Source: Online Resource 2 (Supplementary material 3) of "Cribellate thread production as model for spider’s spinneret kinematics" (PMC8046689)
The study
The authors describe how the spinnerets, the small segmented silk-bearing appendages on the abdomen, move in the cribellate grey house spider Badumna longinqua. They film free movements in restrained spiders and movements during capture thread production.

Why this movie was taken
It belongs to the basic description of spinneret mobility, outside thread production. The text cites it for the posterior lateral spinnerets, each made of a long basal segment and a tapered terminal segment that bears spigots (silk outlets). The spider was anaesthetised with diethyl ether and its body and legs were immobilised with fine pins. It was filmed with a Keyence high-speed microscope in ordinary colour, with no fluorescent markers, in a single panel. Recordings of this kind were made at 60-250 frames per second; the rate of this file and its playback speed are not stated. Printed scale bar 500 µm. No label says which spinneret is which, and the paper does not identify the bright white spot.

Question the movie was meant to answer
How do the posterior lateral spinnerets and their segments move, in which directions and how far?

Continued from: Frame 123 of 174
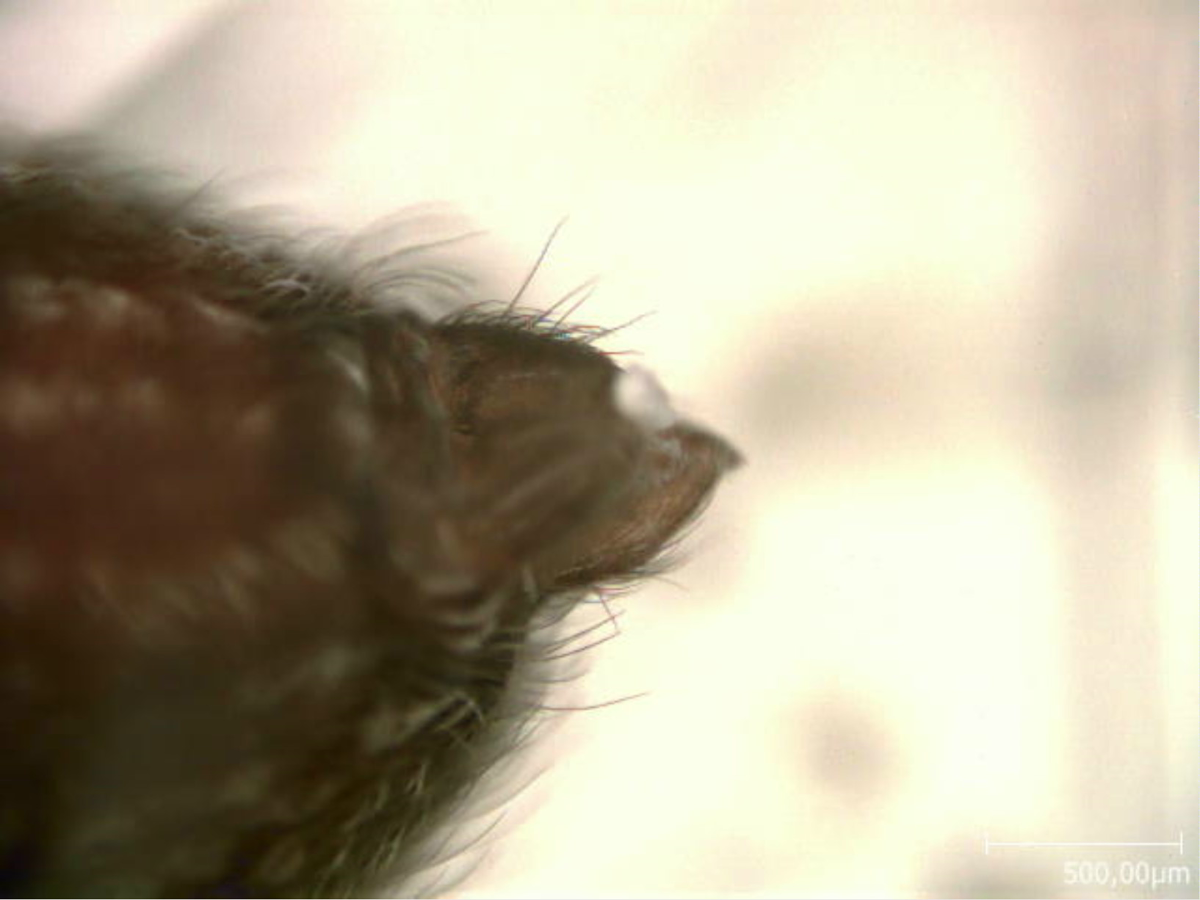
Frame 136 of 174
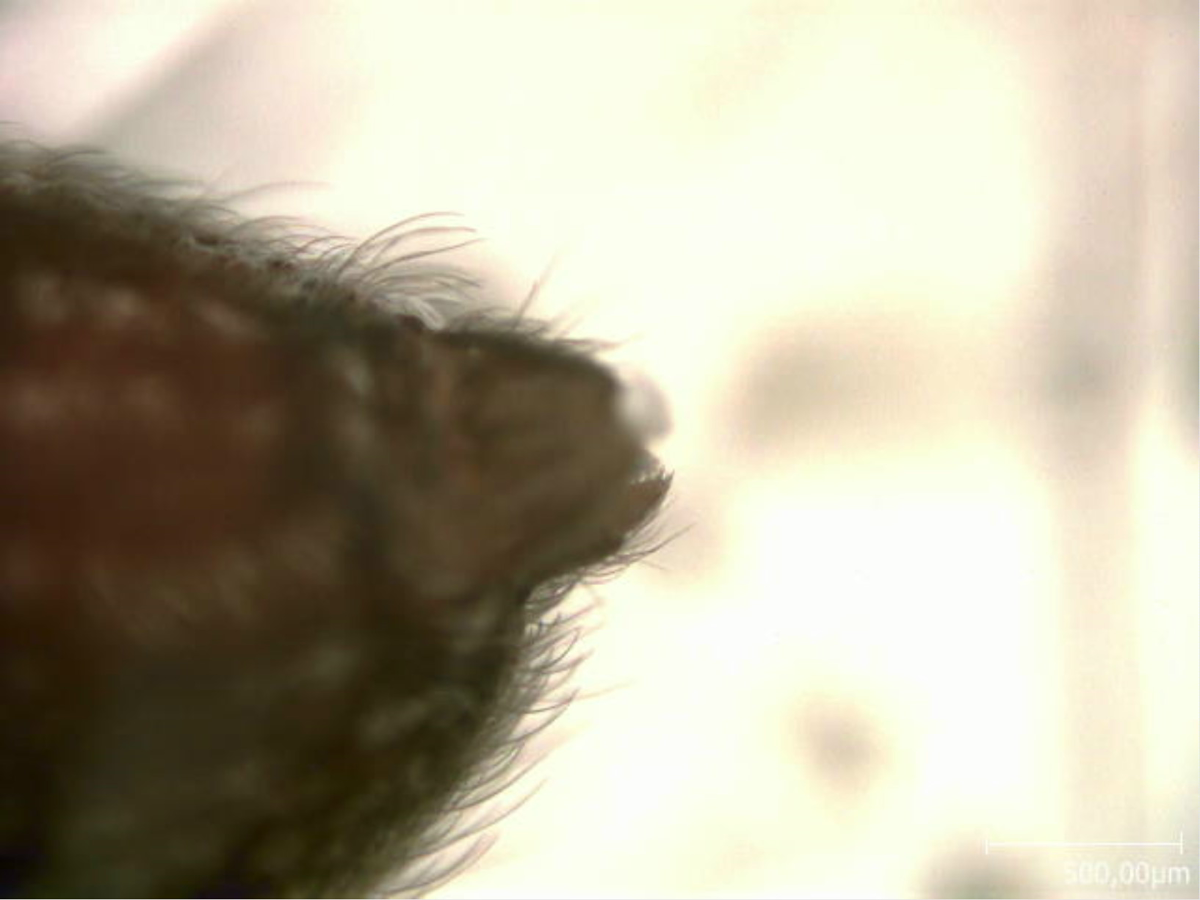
The posterior lateral spinnerets finish extending, part, close again and fold back into the compact posture. The far tip, leading, advances about 0.16 mm by frame 127, and by frame 129 the near one has dropped away from it, leaving two tips roughly 0.13 mm apart. Fine projections, probably spigots, line their facing edges.

The far spinneret then adducts, crossing behind its partner again at frame 131. By frame 132 both swing toward the near side, the far tip having adducted by roughly 0.2 mm and the near one standing about 0.12 mm outward of its frame 129 position, and their tips almost meet. Such a geometry could bring fibres together, though no thread is visible. They part briefly once more at frame 133 as both withdraw and the near one swings further out.

By frame 134 the near tip has withdrawn about 0.18 mm and swung back in, and the far one is nearly hidden. The blunt spinneret's tip, by contrast, protrudes by nearly 0.1 mm at frame 132 before drawing partly back. Retractor muscles therefore probably act mainly on the posterior lateral pair, perhaps helped by falling pressure. The closed pose then largely holds; the final softening of the spinnerets reflects a changed focal plane or depth.

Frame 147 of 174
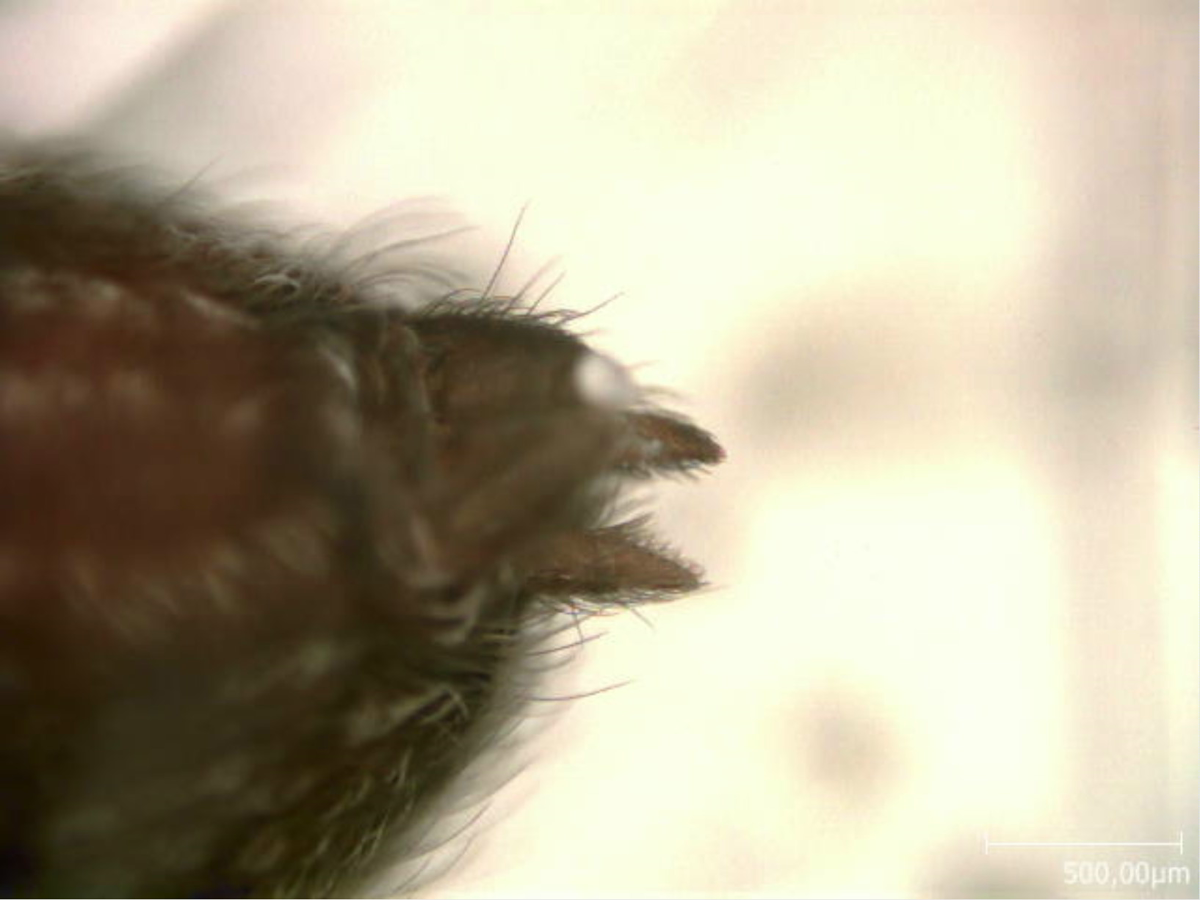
The posterior lateral spinnerets unfold again from the closed posture, first parting and then extending. The near one leads, its tip swinging about 0.2 mm outward by frame 140, while the far one emerges beside the white material. From frame 141 to 145 the far tip drifts about 0.1 mm outward and the near tip eases slightly inward, so both move the same way and the gap grows only slowly to about 0.3 mm. By frame 147 both extend, and both tips shift toward the near side, by roughly 0.1 mm each.

The near terminal segment turns from oblique to nearly in line with the body axis, so basal abduction is probably joined by distal straightening. The blunt spinneret meanwhile withdraws and tips outward by about 0.12 mm. Opposite movements of neighbours again favour separate muscles, with pressure perhaps aiding the final paired extension. Bristles and probable spigots sharpen partly through refocusing, as the abdominal hairs blur; no thread spans the gap.

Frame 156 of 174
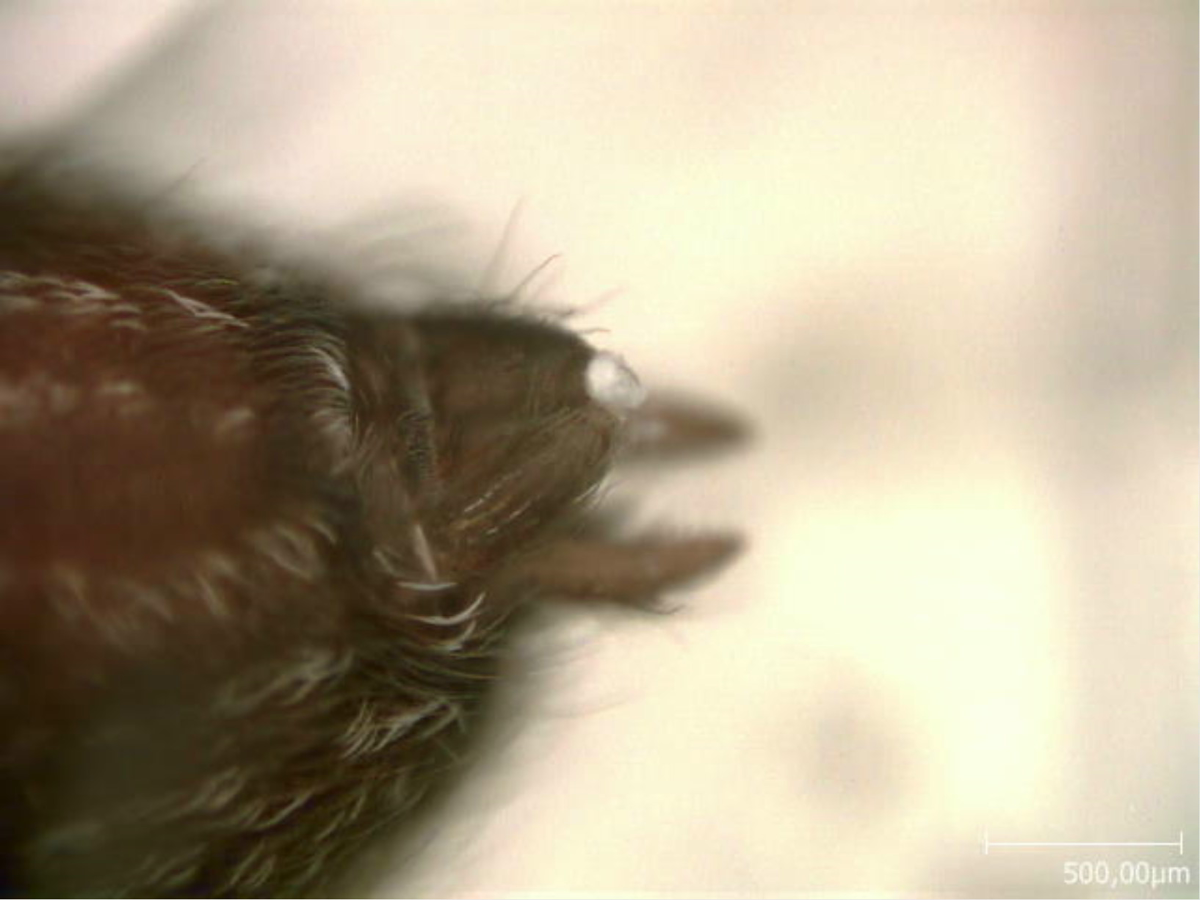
The posterior lateral spinnerets close toward each other, swing together to the far side, then abruptly reopen. Both tips adduct by roughly 0.09 mm by frame 149, halving their gap to about 0.17 mm. After a brief hold, the near one keeps adducting while the far one withdraws and swings outward, so by frame 155 they lie about 0.1 mm apart with the spigot-bearing edges facing. The near shaft turns oblique as a whole, which points to basal adductors. Opposite actions (adduction on one side, abduction on the other) again require side-specific control.

In the last interval the near tip abducts about 0.19 mm and the far one extends about 0.1 mm, reopening the gap to nearly 0.3 mm. A sudden abductor burst or recoil after adductor release could do this, perhaps with pressure aiding extension. Both blur, so they probably also tilted in depth, although some refocusing is evident.

The blunt spinneret dips and lifts back by frame 151, then protrudes by only about 0.06 mm by frame 155 and partly withdraws in the last interval, just as the far one extends, so it does not drive the reopening. No thread bridges the pair.

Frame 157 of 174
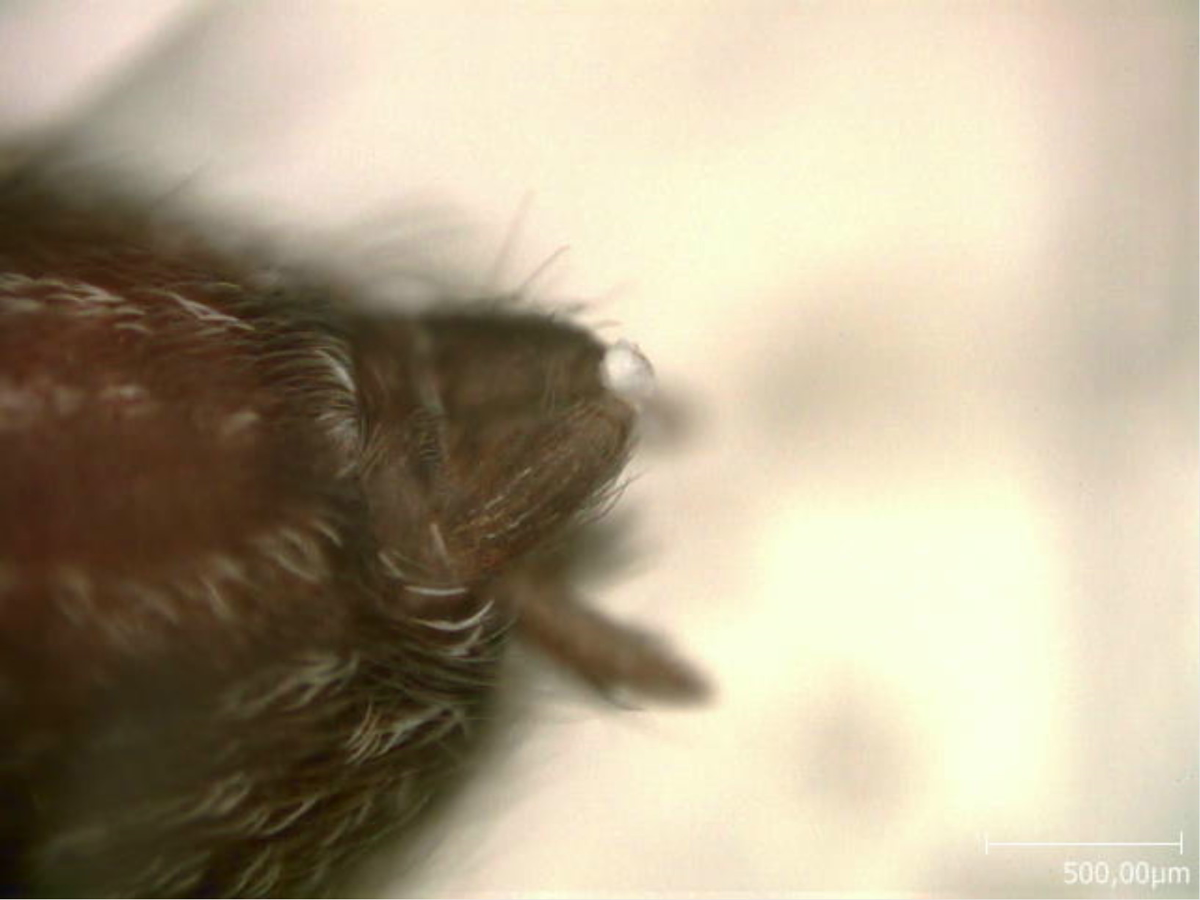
The near posterior lateral spinneret continues the abduction begun one interval earlier, now as one of the largest strokes so far. Its tip travels about 0.37 mm in one frame interval and the visible shaft rotates by roughly 30-35°. The terminal segment stays slightly bent inward, so the basal joint again probably does most of the work, through an abductor burst or recoil as adductors let go.

The far spinneret reverses its recent extension, its tip drawing back about 0.17 mm until only a blurred end shows beside the white material. It may also tilt in depth. The tips now stand about 0.7 mm apart. Meanwhile the blunt spinneret and its bristly neighbour extend by only about 0.05 mm.

This combination closely matches the frame 75 stroke, suggesting a recurrent, side-specific motor pattern; pressure alone could not extend some spinnerets while withdrawing another. The outward swing again uncovers the blurred bristly structure, and no thread spans the gap.

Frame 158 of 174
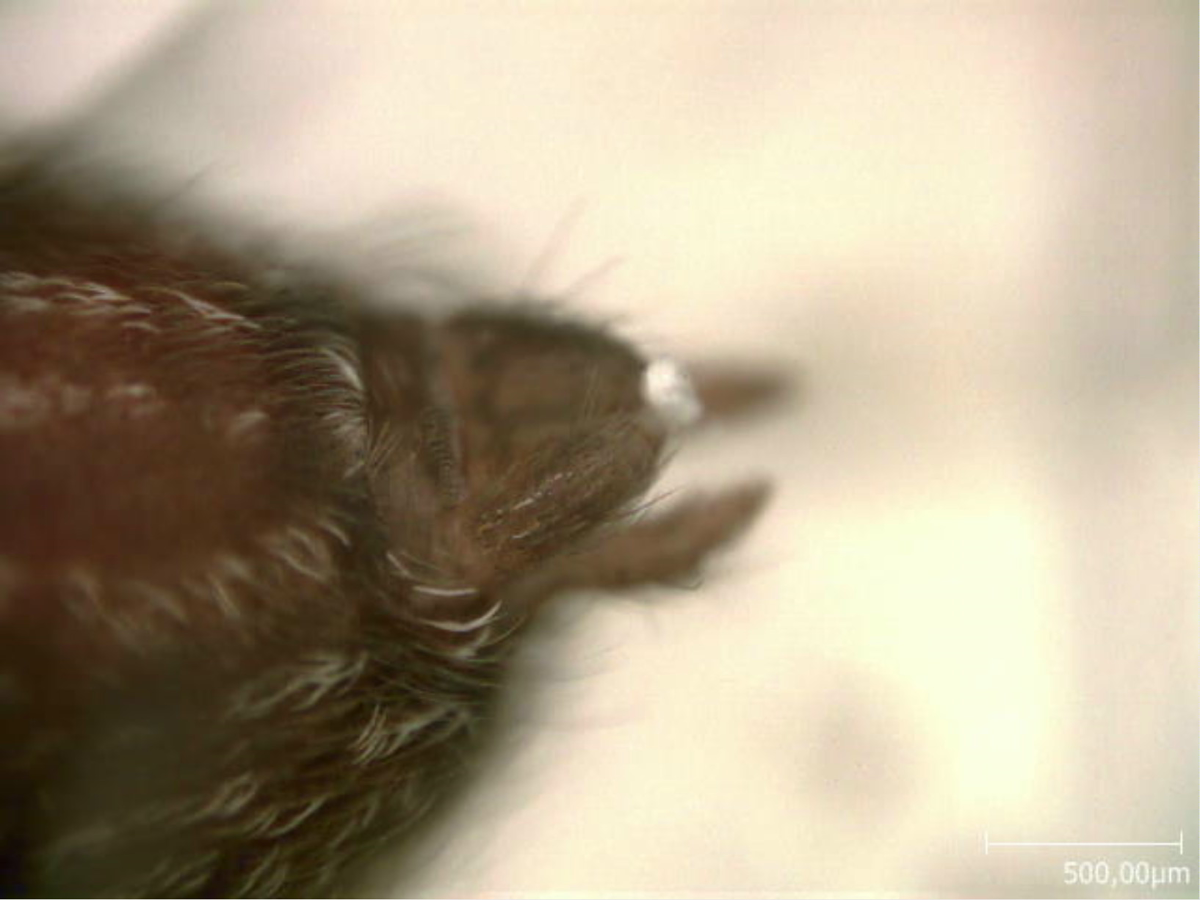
The near posterior lateral spinneret reverses its abduction with the largest single-interval stroke so far. Its tip sweeps about 0.55 mm inward and the shaft rotates by roughly 50°, so it overshoots the body axis and ends angled toward its partner. The basal segment turns almost as far as the terminal one, which stays bent inward, so basal adductors probably power the stroke. Elastic recoil of the stretched joint membrane may start it, but the overshoot makes recoil alone unlikely.

Meanwhile the far spinneret re-extends about 0.27 mm from behind the white material, cutting the gap between tips from 0.7 to nearly 0.3 mm. The blunt spinneret's tip protrudes about 0.1 mm, its basal fold about half that, while the abdominal hairs stay put. Because the whole group lengthens together, a pressure rise or retractor relaxation could contribute here, with muscles steering the near side. The spread was thus brief, and no thread is visibly drawn out.

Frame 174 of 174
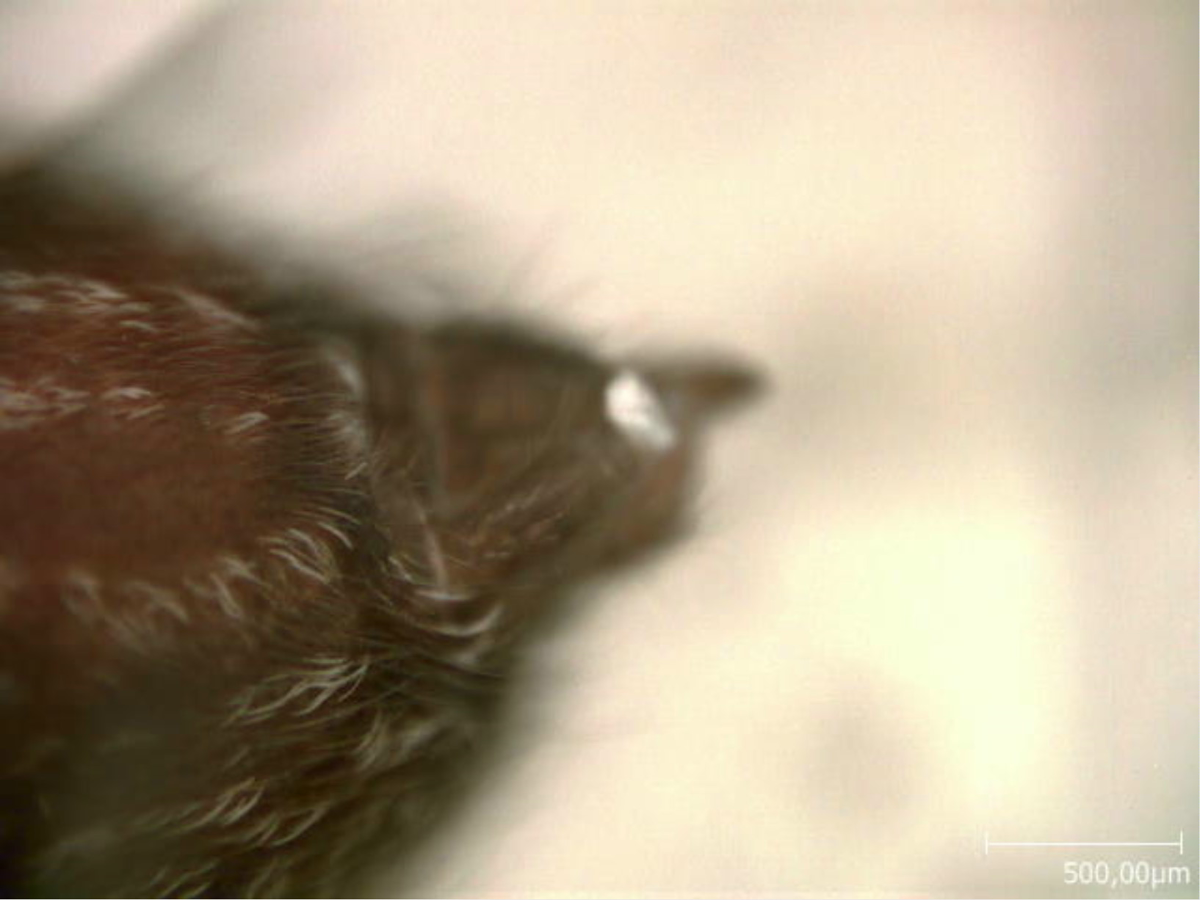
The posterior lateral spinnerets fold shut, briefly reopen, then fold again and settle, with the two sides acting differently. Within one frame interval, by frame 159, the near terminal segment bends sharply across the blunt spinneret's rear edge, carrying its tip about 0.25 mm inward, while the far tip stays nearly put. The clear kink between segments shows strong distal flexion, unlike the mainly basal strokes before.

That pose holds while the far spinneret draws back gradually from frame 162. In the interval ending at frame 165 the near segment partly straightens and swings outward, just as the far one finishes withdrawing, about 0.25 mm in all. By frame 167 both have reversed: the near one flexes again and the far one re-extends. Such opposed timing needs side-specific muscles, probably flexors of the near distal joint plus retractors of the far side.

The closed pose then persists while the far tip draws back by about 0.1 mm and the blunt tip withdraws, ending about 0.1 mm back from its starting position, and the white material turns with it. Muscle tone or joint stiffness could hold the pose, with falling pressure aiding withdrawal. The far spinneret is still the one projecting at the end. No thread is visible.

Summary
Spinnerets are jointed cuticle appendages that place fibres. In spiders generally, muscles aim them and haemolymph pressure probably helps extend them. Times are frame numbers because the frame rate is unknown. The group began folded (frame 1). One of the tapered pair, probably the posterior lateral spinnerets, then swung out from behind its flexed partner (5-8), and the two uncrossed (24-27). From 33 to 96 they swung outward and inward, sometimes together (88-96), often separately or in sequence (36-46, 63-71), mixing held poses with fast strokes. They folded by 107, held that pose to about 120, reopened and refolded by 136, and unfolded again from 137. The largest strokes came at 157-158, when one spinneret abducted and then swept back about 0.55 mm. After more flexing (159-167) the group settled nearly closed, with the far tip still projecting (174).

Opposite simultaneous movements argue for side-specific muscles; pressure or retractor relaxation could explain shared protrusion (123). The movie shows neither muscle activity nor pressure, and no thread was visibly drawn out.

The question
The movie answers this partly. The posterior lateral spinnerets abduct and adduct (33-34, 157-158), extend and withdraw (88-96, 123-136), and swing together to one side (23, 132, 155). The near shaft rotated up to about 50° between frames, with tip excursions up to about 0.55 mm. Most strokes look basal, but the terminal segment straightens by 88 and flexes strongly by 159, so the distal joint moves too. Tips ranged from overlapping (123) to about 0.7 mm apart (71, 157).

These are projected distances: a single view hides depth and twisting, identity is inferred from shape, and the unknown frame rate prevents speed estimates.

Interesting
1. Near abduction with far withdrawal recurs (75, 157), followed in the second case by a fast reversal (158). This could be a motor pattern used in fibre handling, since in other cribellate spiders the posterior spinnerets abduct with each combing stroke (PMC4785983), or struggling during recovery from ether. Confidence is moderate for the pattern, low for its function. Test: record muscle activity with synchronized two-view video, and compare with thread production.

2. The blunt appendage and its bristly neighbour flank the midline and converge near the white material (46, 83). They are probably the anterior lateral pair, moving partly independently of the posterior lateral pair: the study's other recordings show a short, blunt pair just behind the cribellum, with longer tapered spinnerets beyond it. Confidence is moderate. Test: identify spigots by electron microscopy of the same animal, then track each appendage.

3. White material stays at the blunt tip, with a wisp that moves and disappears (33-49, 75). It could be adhering silk, which might tether neighbouring spinnerets, or excreta. Silk seems likelier, because another recording of the study shows a similar white clump between the blunt spinnerets with a thread leading away from it. Confidence that it adheres is high; its identity is not settled. Test: sample it for microscopy and for guanine, a common spider excretory product, and film before and after removal.

